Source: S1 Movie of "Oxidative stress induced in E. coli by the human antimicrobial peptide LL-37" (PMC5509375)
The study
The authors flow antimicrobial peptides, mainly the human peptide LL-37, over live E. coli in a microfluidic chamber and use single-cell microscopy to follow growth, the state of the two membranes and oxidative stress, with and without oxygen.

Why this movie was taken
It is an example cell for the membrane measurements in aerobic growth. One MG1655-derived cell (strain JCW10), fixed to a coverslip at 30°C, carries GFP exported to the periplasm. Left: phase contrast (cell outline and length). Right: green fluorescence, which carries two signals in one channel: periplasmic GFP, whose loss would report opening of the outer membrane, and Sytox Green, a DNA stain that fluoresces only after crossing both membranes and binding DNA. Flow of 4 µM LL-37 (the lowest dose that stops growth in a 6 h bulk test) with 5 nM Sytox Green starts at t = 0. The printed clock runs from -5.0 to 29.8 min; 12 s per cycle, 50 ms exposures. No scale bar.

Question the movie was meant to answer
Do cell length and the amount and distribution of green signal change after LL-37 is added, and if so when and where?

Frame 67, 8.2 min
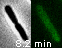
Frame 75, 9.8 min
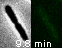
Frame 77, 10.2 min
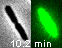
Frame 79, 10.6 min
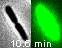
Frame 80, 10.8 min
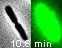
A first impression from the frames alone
Sytox first appears around the constriction and then spreads to the poles. Seen: Sytox appears within one 12 s cycle at 10.0 min, first covering about the middle half of the cell. The unsaturated light beside the cell is also strongest at midcell, then evens out along the length by 10.6-10.8 min. Inference: the inner membrane may fail at or near the division site, with nearby DNA capturing dye first. A greater local amount of DNA at midcell, or blur adding light from two nucleoids, could give a similar first image.

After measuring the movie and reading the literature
DNA dye enters peptide-damaged bacteria near the middle
In two of three E. coli cells attacked by the human peptide LL-37, a DNA dye lit up the DNA next to midcell first and reached the ends within about 12 to 36 seconds, while in the third one half of the cell lit first, so the inner membrane may often break near the division site.

LL-37 kills E. coli by crossing two membranes. In this cell the outer membrane opens first (periplasmic GFP fades), then the inner one, reported by Sytox binding DNA. The question is where the inner membrane gives way. The decisive tests, a septum marker and a non-constricting comparison, are missing, and only three Sytox cells exist in the movies. Two of the three stain near midcell first.

The first reader's observation is real. Between 9.8 and 10.0 min green jumps, and the clipped region is 21 px long in a 45 px cell, 1.4 px from its centre, where the phase waist sits. It reaches 32, 38 and 39.5 px over the next three cycles. Clipping alone does not explain this: at equal contour width the first image is 26.3 px long and the last 38.7 px. The paper's Fig 1A shows the same time point at lower gain: two unequal lobes flanking the waist. The dye is on DNA beside the constriction, not in it.

S5 is unclipped, so its final image can be used to correct for DNA. In the first clear frame, DNA near the midcell gap has 36% of its final signal, the outer parts 16% and 12%; the ratio falls from 2.6 to 1.15 in 12 s. By then one outer part has caught up.

S3 counts against a simple rule. Its lower outer part is as early as midcell (0.29 vs 0.24 at frame 261); only the upper half fills from midcell outward. CellROX there had already outlined both nucleoids. The CellROX control is roughly flat but its middle bin reaches 1.21 in one S2 frame, so S5 stands well clear of it and S3 less so.

The best reading is that in S1 and S5 the inner membrane opened first near midcell (about 80%). That the break is at the septum is untested (about 45%). Capture of scarce dye by the nearest DNA would explain the spread, but that too is inference; nucleoids spreading after entry is excluded only in S3.

The paper describes the Sytox pattern as resembling nucleoids and reports septal entry of LL-37 into the periplasm; the figures opened plot total Sytox only. The nearest outside case is complement, whose pores at division poles damage the inner membrane, while cecropin A is reported to open it at an endcap. The group's earlier LL-37 paper could not be read and may already cover this. I score it as a modest new case of a known kind.

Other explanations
1. More DNA at midcell or static nucleoid shape. AGAINST: early/late division removes static DNA, and midcell is a DNA minimum in S5 (39 vs about 52). FOR: the two lobes are nucleoid DNA, and S1 has no unclipped late image to divide by. 8%.
2. Clipping plus blur of two evenly lit nucleoids. FOR: S1 is heavily clipped. AGAINST: equal-width contours differ, S5 is unclipped (max 102), Fig 1A shows small inner lobes. 3%.
3. Nucleoids compact near midcell and spread after the membrane opens. FOR: S1 and S5 have no DNA marker before entry, so this is not excluded there. AGAINST: in S3 CellROX shows both nucleoids full length before Sytox, but S3 is the cell that is not clearly centre-first. About 10%.
4. Entry at no fixed place, with two central cases by chance. FOR: n = 3 and S3 starts in one half. Cannot be excluded as a population statement.
5. Entry near midcell but beside the septum, or two breaks at the inner ends. Not excluded; about 35%, within the near-midcell reading.

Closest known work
PMC5509375 (source, opened): nearest. Same cell and septal entry of Rh-LL-37 into the periplasm; Sytox said to follow nucleoids. Left as new: DNA next to midcell stains before the rest, in 2 of 3 cells, for the inner membrane.
PMC12852941 (opened): complement pores gather at division poles of dividing E. coli, and that is enough for inner-membrane damage by Sytox. Same: midcell weak spot linked to Sytox. Differs: other agent; pores imaged, not dye filling.
PMC8880245 (opened): states that cecropin A opens the outer membrane at the septal region but the inner at one endcap, and melittin makes bubbles at the septum. Same strain and method; other peptides.
PMC6338858 (opened): LL-37 with Sytox Orange; only timing in the passages read.
Memory lead only: the group's 2011 LL-37 single-cell paper and a cecropin A paper; the ids I tried were not in the open collection. The 2011 paper may already describe localised inner-membrane opening.

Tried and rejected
The first S5 axis profile ran past the image edge (flat values at s -26 to -21); redone with proper bounds, and the a check S5 ratios are not used. S3 CellROX before frame 160 is too dim (2-3% of late) for a ratio. S5 frame 283 and S3 frame 258 are near noise. S1 flank light at differing distances is only supporting. My first reading of S3 as a full repeat was withdrawn: its lower outer part is as early as midcell. Searches found no title or abstract stating midcell-first Sytox entry for LL-37.

